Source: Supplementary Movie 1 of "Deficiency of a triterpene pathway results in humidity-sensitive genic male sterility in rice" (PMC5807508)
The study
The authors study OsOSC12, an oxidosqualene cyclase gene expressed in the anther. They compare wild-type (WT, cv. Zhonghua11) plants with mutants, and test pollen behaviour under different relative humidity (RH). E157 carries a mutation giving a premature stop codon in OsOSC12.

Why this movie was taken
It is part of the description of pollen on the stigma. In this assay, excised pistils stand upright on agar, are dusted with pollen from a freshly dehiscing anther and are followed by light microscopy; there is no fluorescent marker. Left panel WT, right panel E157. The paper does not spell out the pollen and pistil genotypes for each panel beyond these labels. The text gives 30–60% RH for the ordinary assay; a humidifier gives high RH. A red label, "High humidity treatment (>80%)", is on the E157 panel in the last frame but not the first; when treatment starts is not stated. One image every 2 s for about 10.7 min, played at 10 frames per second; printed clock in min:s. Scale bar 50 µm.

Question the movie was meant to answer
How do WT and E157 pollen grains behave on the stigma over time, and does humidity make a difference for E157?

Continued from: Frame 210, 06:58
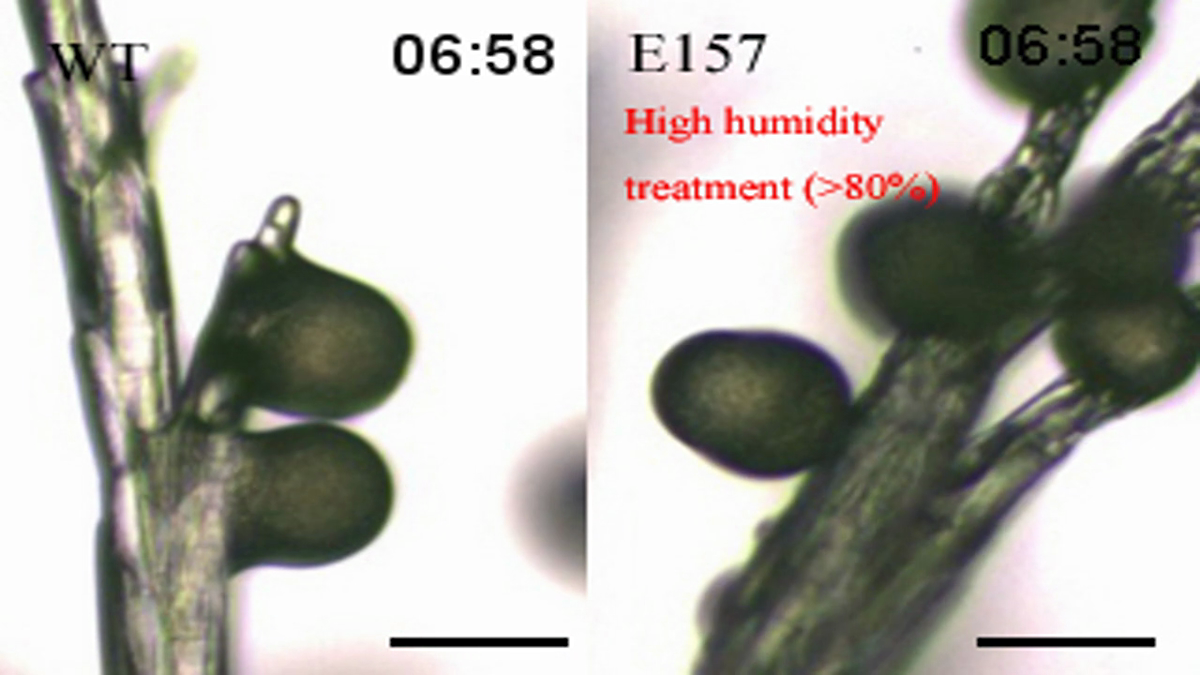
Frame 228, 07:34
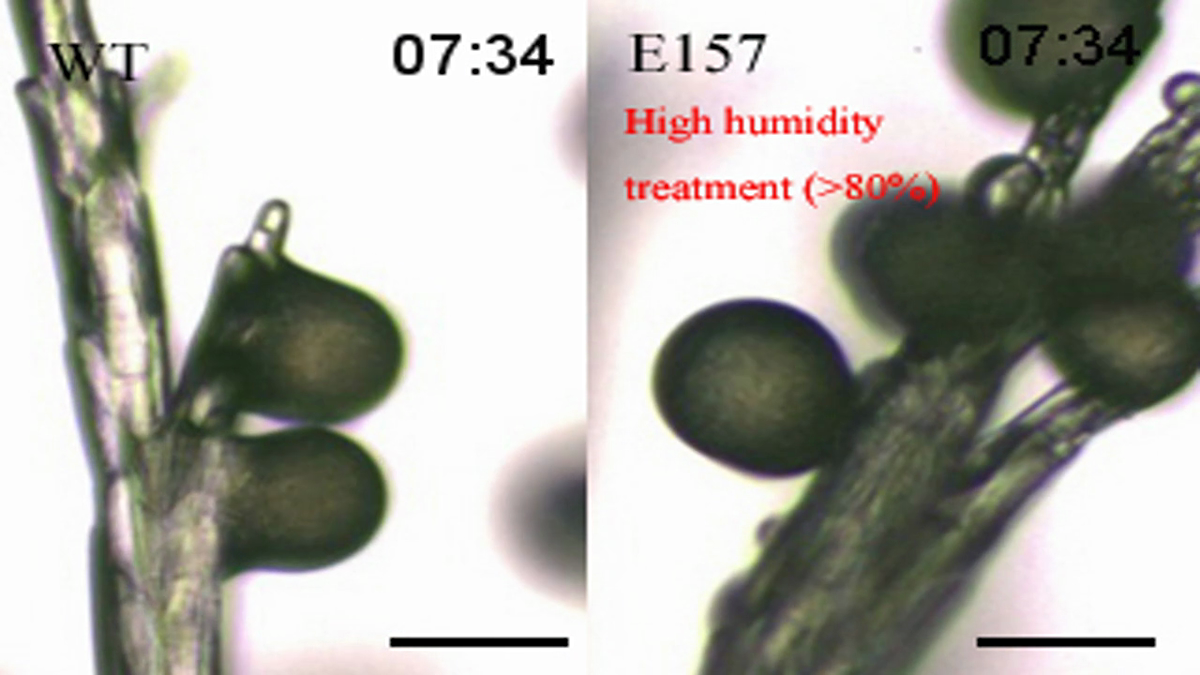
The lower E157 grain now refills from a plump, uneven oval to a full, rounded, turgid cell. Its short axis widens from about 40 to 50 µm while its long axis hardly changes. The change is uneven: the free-end shoulder rises gradually until 07:28, while the wall on the stigma side stays flat or slightly dented, then that last facet rounds out by 07:34. Rising turgor probably has to overcome the stiffness of the buckled wall before it springs back.

Clear droplets return to the E157 stigma, one on a far branch by 07:22 and a larger one beside the blurred upper grain by 07:24, and the grain widens faster after they do. They are probably condensed water, though fluid released by stigma cells could look similar, and liquid reaching the grain may have sped up this final swelling. It still forms no broad WT-like foot.

The WT grains keep their broad seats and smooth domes, now all but touching. Neither genotype shows a tube, so hydration is rescued but germination is not yet demonstrated.

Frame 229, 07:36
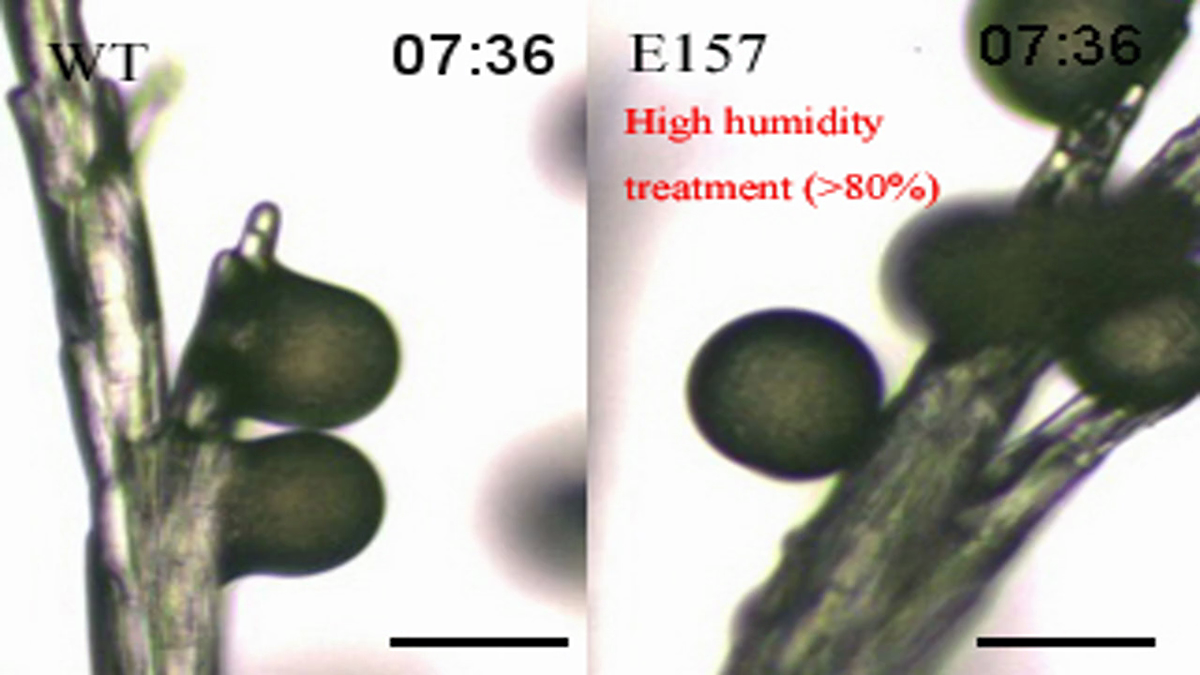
The E157 grain keeps the turgor it has regained even though the free water around it is gone. The large droplet beside the blurred upper grain, those on the far branch and branch flank, and a small rounded bulge next to the lower grain's contact have all vanished or flattened. This need not have taken two seconds: the E157 stigma jumps by about 7 µm, and the separately filmed WT branch jumps by about 2 µm at the same clock time and then drifts the other way, which points to a break in both recordings. The droplets may simply have evaporated, spread or been absorbed during an unrecorded pause, so their loss says nothing reliable about whether the humidity is steady.

The lower grain stays round and evenly dark, apparently slightly smaller by an amount that focus could produce, and its narrow contact still holds. If time was skipped, it has kept its water through that gap; whether it could do so without continued moisture is untested.

The WT grains keep their broad seats and smooth domes across the jump. No tube is visible in either genotype.

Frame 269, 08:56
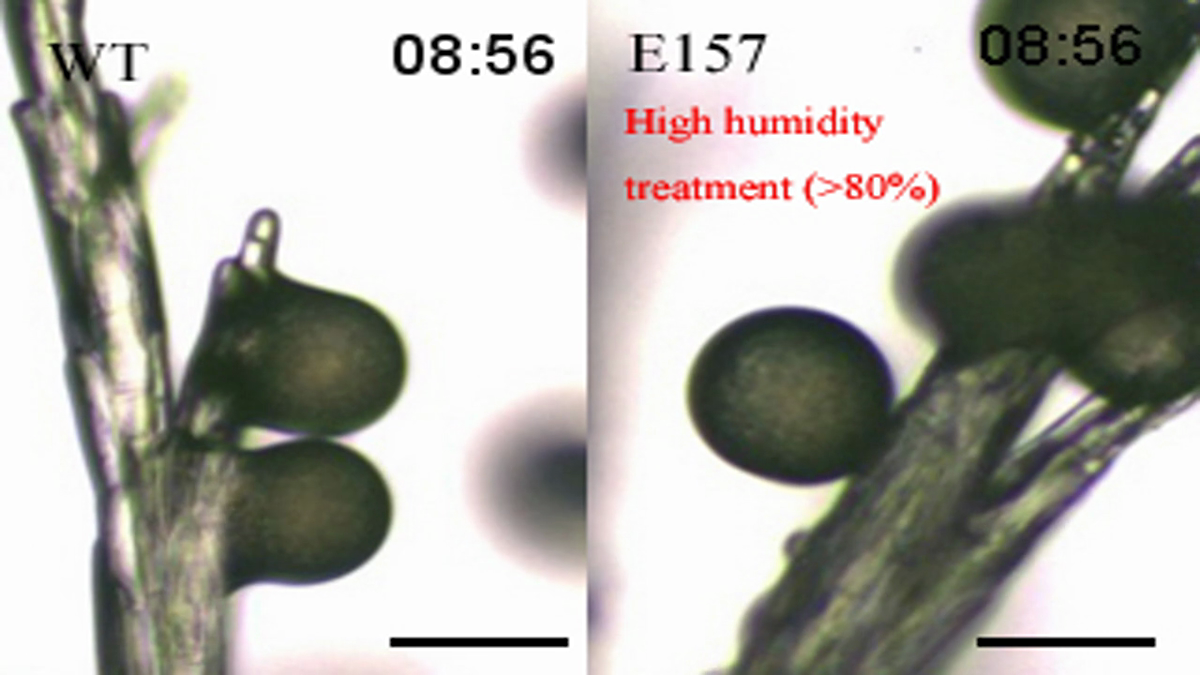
The lower E157 grain holds its turgor and goes on taking up water slowly. Over 80 s it widens by about 2 µm along both axes, to roughly 58 by 49 µm, an increase of about 8% in projected area, and its outline stays smooth and slightly oval. The gain is uneven, with a rise by 08:00, a pause or slight dip near 08:32 and a further rise after it, so there is no clear sign of a plateau. Rising turgor and the stretched wall should eventually oppose further entry, and focus could account for part of so small a change.

No large droplets reappear on the E157 stigma, so the grain does not need visible liquid around it to stay full. Humid air or a thin unseen film may suffice, as may supply through its still narrow contact; the humidity label remains, so stability in dry air is untested.

The WT grains keep their broad feet and smooth domes, shifting about 2 µm with their branch, with no clear volume change. Both genotypes now look turgid but show no tube, so hydration is restored in E157 without germination yet being visible.

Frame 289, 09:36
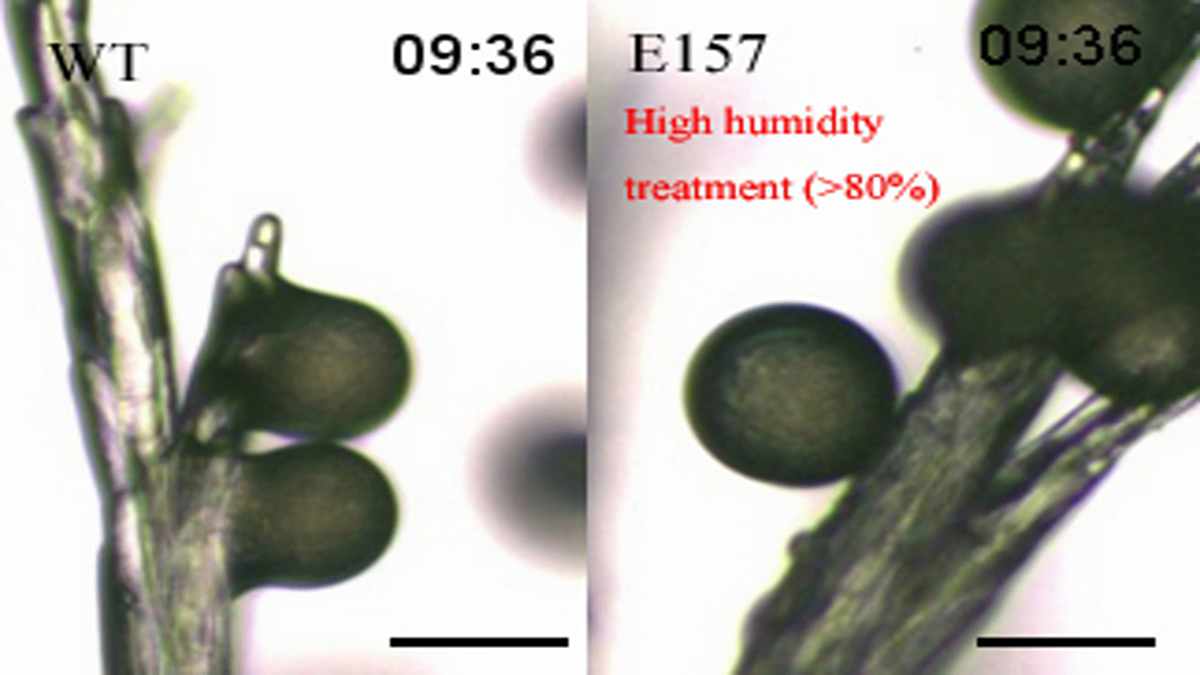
The lower E157 grain is still taking up water, and somewhat faster than in the preceding 80 s. Over these 40 s it swells gradually and smoothly by roughly 2 µm along each axis, to about 60 by 52 µm, gaining about another 8% in projected area. Part of this could be focus, because a dark rim and a faint inner arc become clearer inside the outline, but the widening is progressive. The grain's wall is probably still stretching as turgor rises.

No large droplets appear on the E157 stigma, which again favours supply through moist air, a thin film or the narrow contact rather than visible liquid. The grain still forms no WT-like foot.

The WT grains keep their broad feet and smooth domes and shift 1–2 µm with their branch, without clear swelling. Neither genotype shows a tube.

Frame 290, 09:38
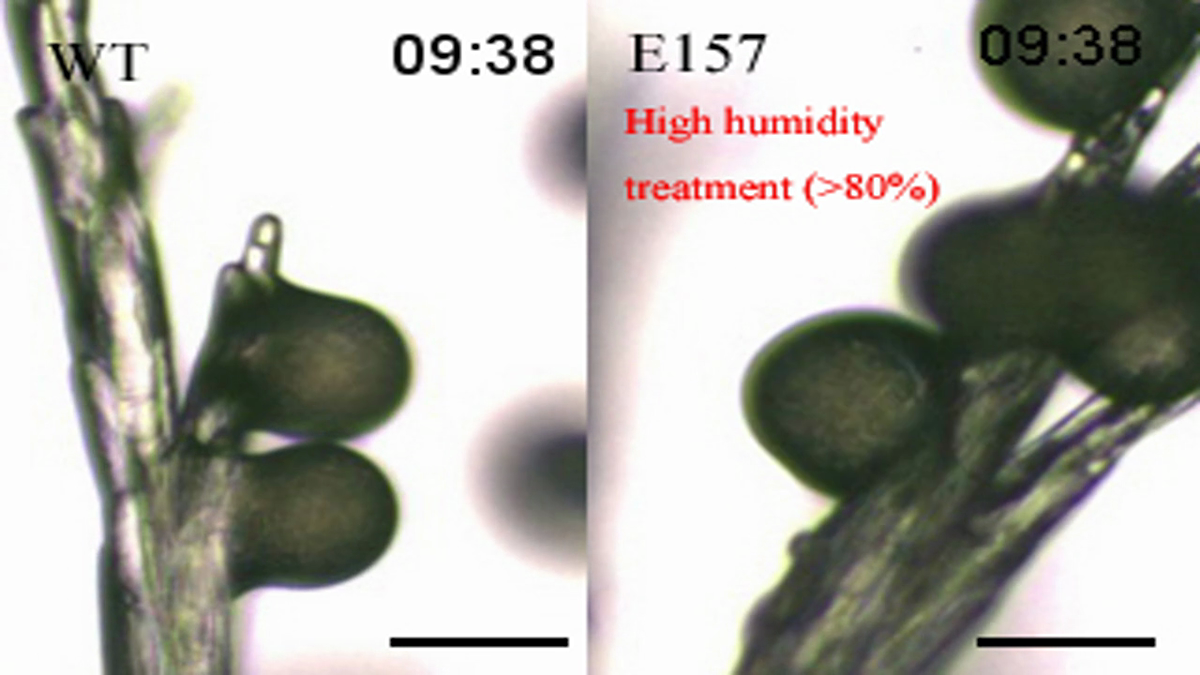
The lower E157 grain finally couples broadly to the stigma, snapping onto it within two seconds. Its free edge moves about 15 µm toward a branch that stays still, so the grain itself moves. The faint inner arc shifts from its top to its stigma-facing side, suggesting it rolls as it is drawn in. The narrow contact becomes a wide seat, with a straight lower flank running into the stigma much like the WT foot.

This is too fast for growth or swelling. A thin liquid film, exuded fluid or softened pollen coat probably bridged the gap, and surface tension pulled the grain in, as happened when the upper WT grain swung onto its papilla near the start. The arc might be the aperture rim, but that is unproven. Moist surroundings therefore coincide with repaired contact as well as restored volume, but contact improves only after most of the rehydration, whereas WT made its foot without the humidity label.

The WT grains are unchanged, and no tube is visible in either genotype.

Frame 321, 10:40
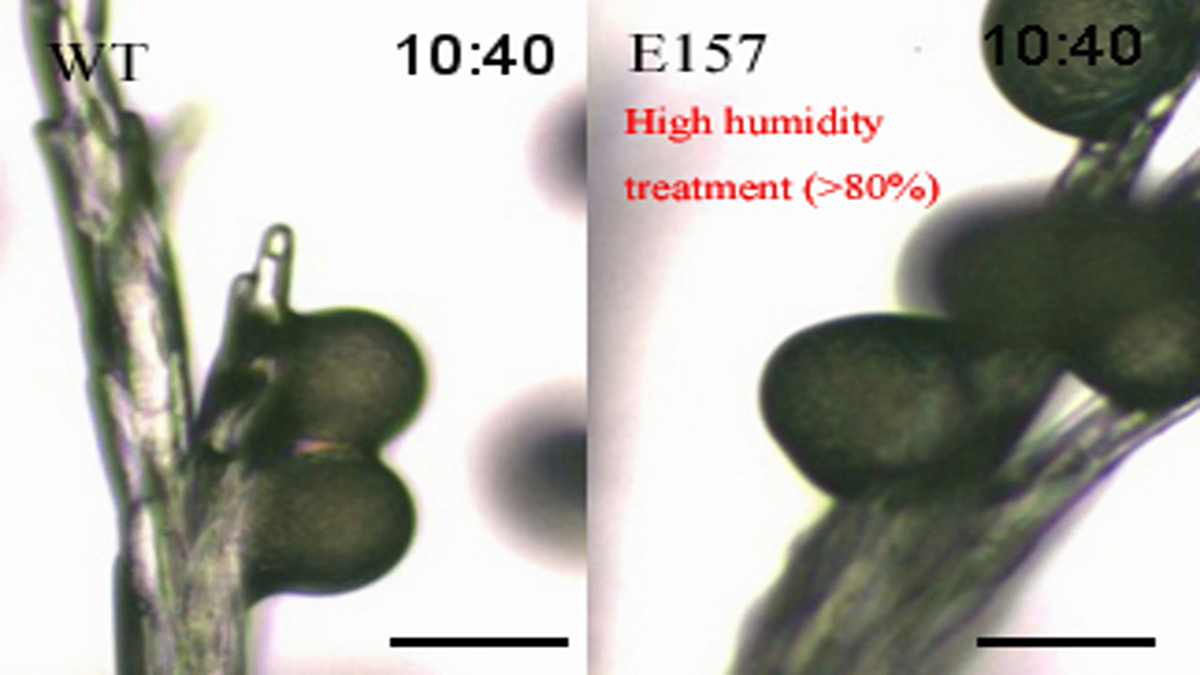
Both genotypes end with turgid grains held by what look like liquid bridges, and the WT pair now joins grain to grain in a single quick event. The WT grains already lie nearly in touch, with only a wedge-shaped opening left between them near the stigma. At 10:08 this opening starts to fill from the grain side, and by about 10:14 it has closed. In the same few seconds the upper grain's flare along the papilla drops, leaving a rounder shoulder and a sharp notch beside the papilla, and then little changes to 10:40. A change this fast is most simply two menisci merging: fluid pollen coat, exuded fluid or surface liquid probably ran into the new junction, with surface tension drawing the grains together. This supports the earlier meniscus reading, though a small tilt could contribute.

The lower E157 grain keeps its new seat rather than recoiling. Its contact broadens further by 09:48, then more slowly as the grain moves a few micrometres toward the branch, developing a WT-like flared flank. The junction is probably wetting progressively.

No tube is visible in either genotype, although hidden contact faces could conceal one. The movie therefore shows humidity-associated rescue of E157 hydration and, later, contact, but not germination.

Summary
A rice pollen grain on a dry stigma must gain water through its contact faster than it loses it to air. The WT grains swung or rolled onto the stigma between 00:28 and 01:16 and by 02:22 had each spread a narrow contact into a broad, meniscus-like foot, losing little size (about 7% of the lower grain's thickness). Bumps came and went on their surfaces, perhaps the fluid beads that normal rice pollen exudes (PMC12008421), perhaps wall wrinkles; both were smooth by 06:58. E157 grains stayed attached by narrow contacts but shrank from the first seconds, became angular with bright internal patches, and remained so until the humidity label at 05:58. Droplets then formed on their stigma and once on the lower grain, which was plump by 06:18 and rounded out by 07:34; it kept swelling until 09:36 and snapped onto the branch by 09:38. The WT grains closed on each other by 06:46 and joined at 10:08–10:14. No tube was visible. OsOSC12 may therefore support a coat that limits water loss or aids coupling, but the movie shows no molecules.

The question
The movie answers partly. Before treatment, WT grains stay nearly full and seat broadly while E157 grains adhere but dehydrate. After the label, the E157 grain that stays in focus refills within about 15 s and later seats broadly (09:38–10:40). Humidity therefore makes a difference to E157 hydration, supported by timing after minutes without recovery. Another rice coat-lipid mutant, oscer1, likewise dehydrates rapidly and regains fertility above 80% RH (PMC12346373). Limits are the few grains, unspecified pistil genotypes, no E157 grain left in dry air and no humid WT. The recording probably breaks at 05:58 (E157) and at 07:36 (both panels), so the clock may hide time there. Refilling began as droplets appeared, so liquid water may have supplied the grain alongside vapour. Germination and fertility are not shown.

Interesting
1. The E157 grain coupled broadly only after rehydrating, whereas WT coupled without humidification. E157 may fail to release the fluid that WT settles on, its coat may need water to become fluid, or a water film may have bridged the gap. The order is clear, in one grain; the mechanism is a guess. Imaging exuded fluid and stained coat lipid during controlled humidity, without condensation, would test it.

2. The refilled E157 grain exceeded its starting size, about 60 by 52 µm against 50 by 41 µm. It may have been partly dehydrated at the start, or its wall may stretch beyond normal in moist air. I am moderately sure, given focus changes and rotation. Volumetric imaging of both genotypes from anther opening, in dry and humid air, would tell.

3. The WT grains drew together for minutes and then joined within about 6 s, as merging menisci would. Shared coat or exuded fluid could let neighbours exchange water, perhaps helping clustered grains. The joining is clear, any benefit speculative. Mixing WT with E157 grains in dry air would test whether a WT neighbour rescues hydration.

